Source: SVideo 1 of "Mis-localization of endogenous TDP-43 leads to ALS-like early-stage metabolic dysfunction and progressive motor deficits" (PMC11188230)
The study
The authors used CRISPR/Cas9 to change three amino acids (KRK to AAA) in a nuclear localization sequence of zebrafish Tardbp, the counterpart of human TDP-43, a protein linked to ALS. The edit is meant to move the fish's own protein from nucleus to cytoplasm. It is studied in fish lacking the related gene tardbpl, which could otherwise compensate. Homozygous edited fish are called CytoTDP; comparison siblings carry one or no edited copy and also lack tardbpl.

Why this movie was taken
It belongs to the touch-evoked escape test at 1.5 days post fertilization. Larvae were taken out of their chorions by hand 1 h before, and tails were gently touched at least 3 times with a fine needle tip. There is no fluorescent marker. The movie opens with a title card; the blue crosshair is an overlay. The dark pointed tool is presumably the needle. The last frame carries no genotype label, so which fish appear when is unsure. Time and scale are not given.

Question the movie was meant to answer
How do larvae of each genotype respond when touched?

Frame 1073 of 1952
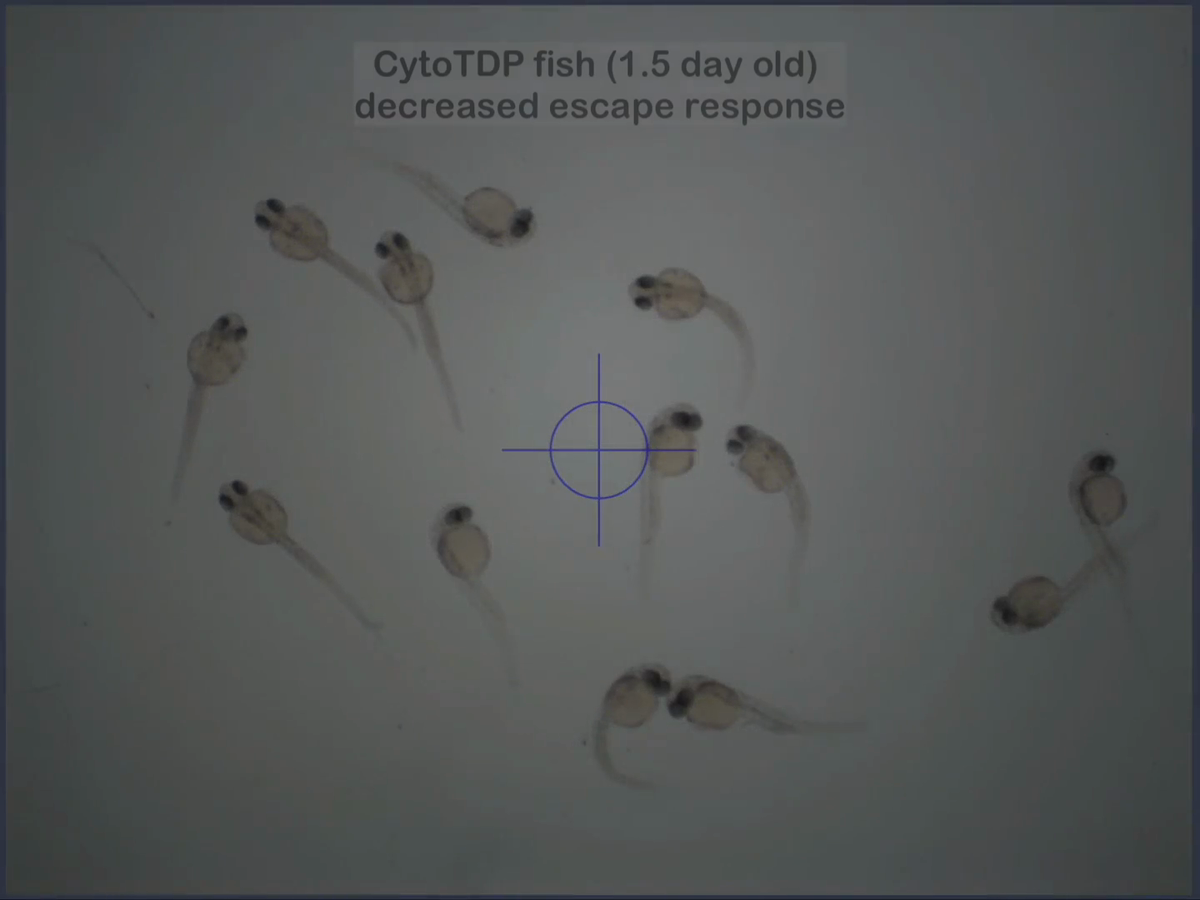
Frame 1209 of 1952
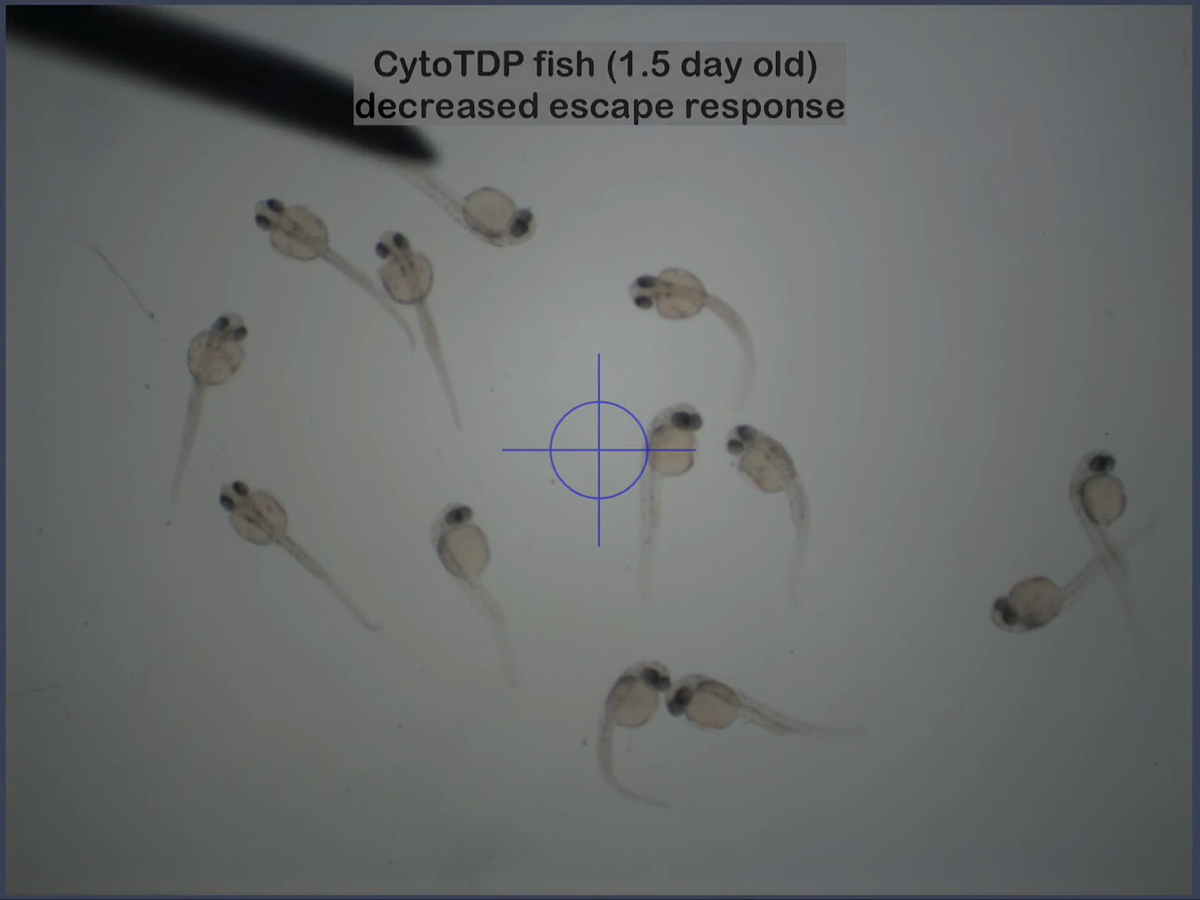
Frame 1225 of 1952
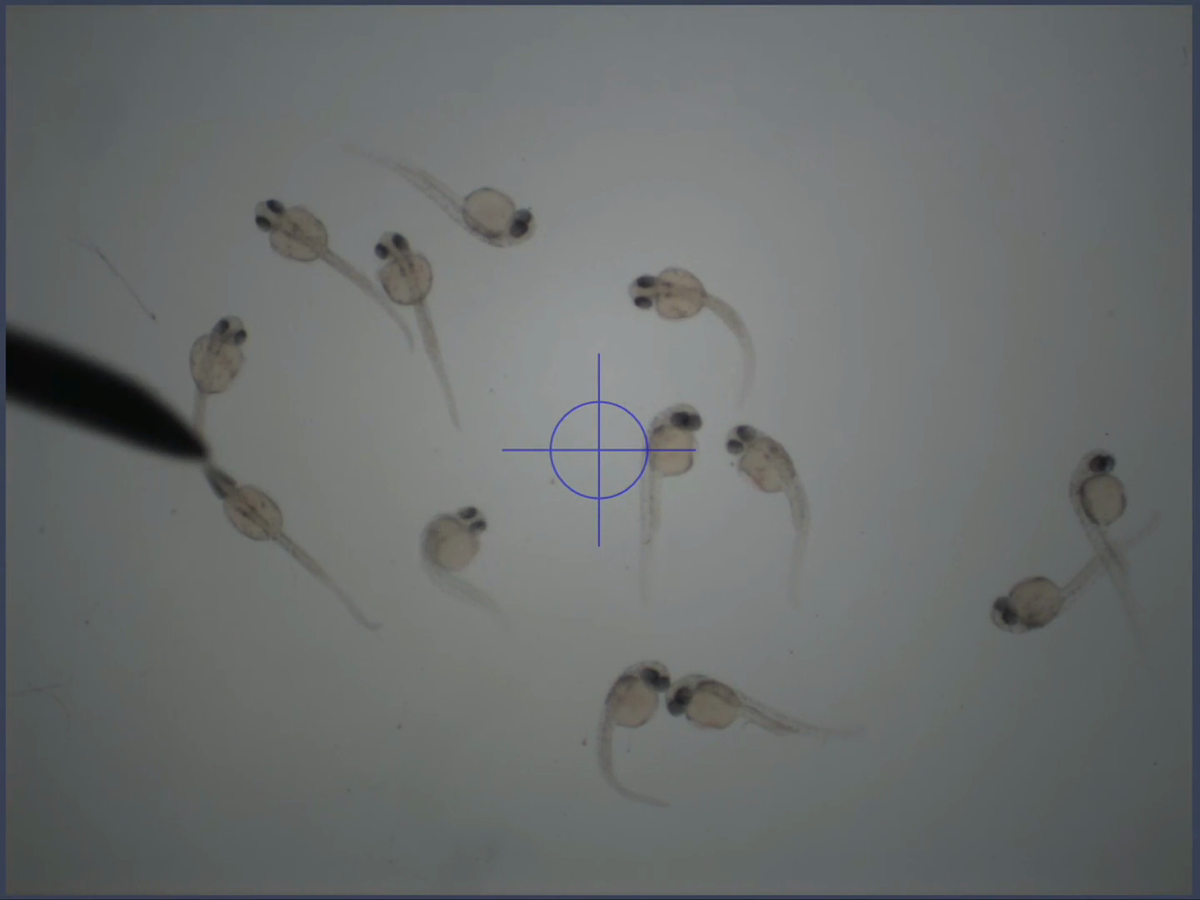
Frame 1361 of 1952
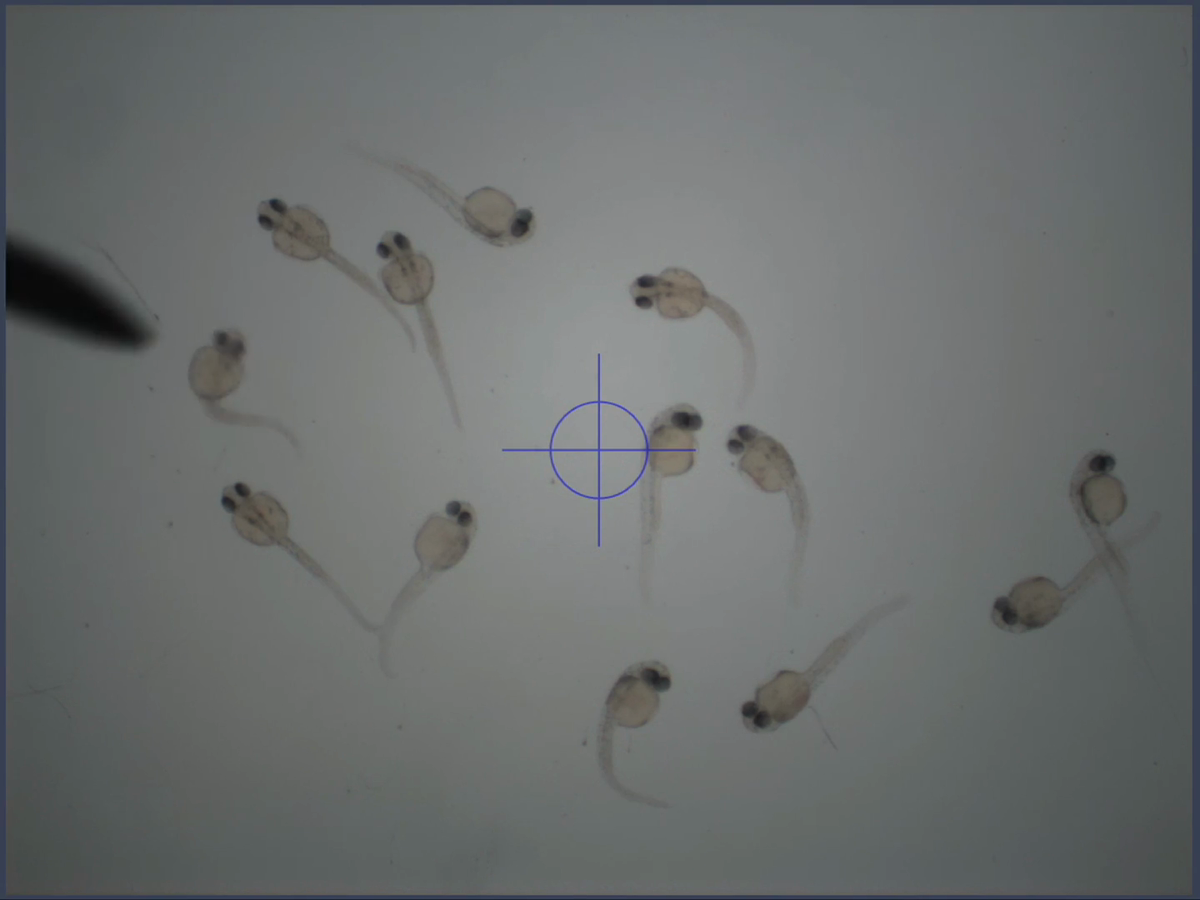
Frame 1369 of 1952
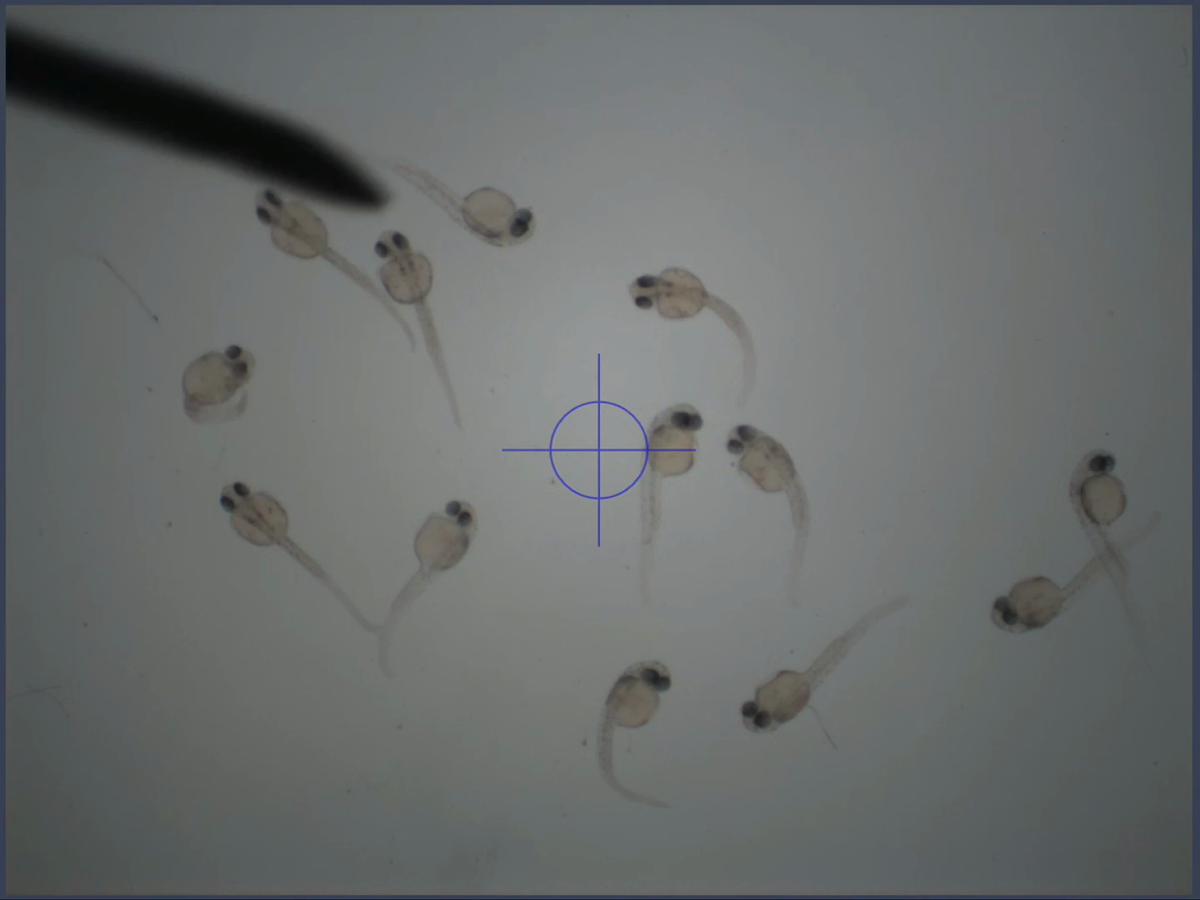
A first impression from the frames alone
CytoTDP larvae have dark eyes but almost no dark skin melanophores, unlike controls of the stated same age. Seen: control larvae carry dark spots over head, yolk, trunk and tail, while nearly all CytoTDP larvae have pale, clean trunks and tails with strongly dark eyes. Known: eye pigment epithelium and neural-crest melanophores both make melanin but have different origins, and skin melanophores darken progressively during the second day. Inference: melanin synthesis is not blocked overall, so the difference could reflect a developmental lag, failed specification, migration or survival of melanophores, or a pigment-mutant background. This matters for the escape result: a lag of a few hours would also produce coiling without swimming, so pigment is a visible stage marker that could separate delay from a motor defect. A whole-clip camera difference is unlikely to be the cause, because the eyes stay equally dark.

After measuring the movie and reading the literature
Pale skin but dark eyes in CytoTDP larvae
In this movie, young fish whose TDP-43 protein has been pushed out of the nucleus have far less dark skin pigment than comparison fish while their eyes stay dark, which the source paper already reports and uses to pick these fish out by eye.

The cause of the pallor could not be tested here: that would need cell labelling, counts over time, rescue and a stage-matched touch test. What can be seen is that the CytoTDP larvae in this movie carry much less dark skin pigment than the comparison larvae.

Scored over every whole fish in one frame per dish, small dark spots cover a median 9.4% of the body around the yolk in 9 controls and 1.9% in 13 CytoTDP fish, and 13 of 13 CytoTDP fish lie below the palest control; a wider region gives 12 of 13. The exception scores on its yolk rim and crossing tails. The CytoTDP clip is slightly softer. With controls blurred to the same edge sharpness the groups still differ (p=0.0004), but separation drops to 11 of 13 and the difference to about threefold. Heavier blur erases it, so the size is approximate. Faint dots remain, so pigment is reduced rather than absent. Eyes are dark in both groups, though not shown to be equally so.

The source paper already reports this. It says some CytoTDP fish are hypopigmented from 1.5 days and recognisable by eye, shows sorted pale and dark embryos at this age (SFigure 5), and follows them to 2 and 5 days (Fig. 2D,E). It also identified mutants by pigment for RNA sequencing.

The first reader suggested a delay that might also explain the weak escape. Delay as the whole cause is unlikely: at 2 days body length is equal and the mutant has a control-like shape with dark eyes, and its back is still pale at 5 days. For delay are the smaller silhouettes and eyes and altered lens and vision genes at 1.5 days. A small added lag is not excluded, and no stage-matched touch test was found. A background pigment mutation is unlikely, because fish with the same edit but intact tardbpl are normally pigmented, as are tardbpl-null siblings.

Two cautions. The text says only some CytoTDP fish are pale, whereas all 13 filmed are; the dish may have been chosen by pigment, and the person touching them could see the group. And zebrafish trpm7 mutants combine sparse, punctate melanophores with touch insensitivity at about 65 hours, so weak touch response need not mean a motor neuron defect. That is an untested lead; the gene list could not be read.

Verdict: real, associated with genotype, already published in the source paper, mechanism unknown. Neither other movie can test it.

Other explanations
1) Developmental lag of a few hours as the whole cause (about 7%). For: pigment darkens over day 2 (established knowledge); silhouettes are smaller (area 4580 against about 5470 px, p=0.0006-0.002, orientation differs) and eyes look smaller; RNA-seq terms at 1.5 dpf include lens development and visual perception (Fig. 9C). Against: length equal at 2 dpf (p=0.41); the 2 dpf CytoTDP fish resembles the control in head and tail shape yet is pale; pallor lasts to 5 dpf. A small lag in addition is not excluded, and the movie cannot stage the fish.
2) Linked or background pigment mutation or off-target lesion (about 5%). For: no pigment genotyping or rescue in the passages read. Against: pigmented deltaNLS homozygotes with tardbpl and pigmented tardbpl-null siblings.
3) Melanin-blocking treatment such as PTU (about 1%). Against: eyes would pale too (established knowledge); no PTU word hit.
4) Focus or exposure as the whole cause (about 2%). For: softer CytoTDP clip; heavy blur reproduces the low score. Against: difference remains at matched edge sharpness (p=0.0004) and is seen within single photographs.
5) Melanosome aggregation rather than cell number: a sub-mechanism, compatible with dot-like cells in Fig. 2E, untested.

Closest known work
Nearest: PMC11188230 (the source, opened): same fish, age and phenotype. Left as new: only a spot-coverage number for one dish per group.
PMC2483736 (opened by passages): trpm7 b508 zebrafish have few, punctate melanophores and are touch insensitive at about 65 hpf; shares pallor plus poor touch response, different gene and later stage. endzone: smaller, less stellate melanophores with transiently pale eye epithelium.
PMC3664566 (opened by passages): vps11; melanophore loss and hyperaggregation, first detected at 2 dpf.
PMC10299809 (opened by passages): tardbp/tardbpl double knockout; no pigment hit; vascular defect, delay of endothelial migration excluded.
PMC5417676 (opened by passages): tardbp mutant; no pigment hit.
PMC3489725 (title and opening only): Mitf not required for zebrafish retinal pigment epithelium.
PMC3612625 (recalled as the original double-knockout paper): not in the open collection.

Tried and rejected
First segmentation found no objects. The second mixed in needle and label and merged fish; its merged CytoTDP pairs scored 0.048-0.050, so every fish was rescored from hand-placed seeds. Skeleton length unreliable (p=0.25-0.47): no length claim. Eye area rejected because control head melanophores merge with the eyes and the fish lie differently. The earlier claim of complete separation after focus matching was withdrawn. Lower contrast simulated on controls: 0.8 gives median 0.063 (0.015-0.094), so ranges overlap. Searches on TDP-43 and pigment gave no independent report.

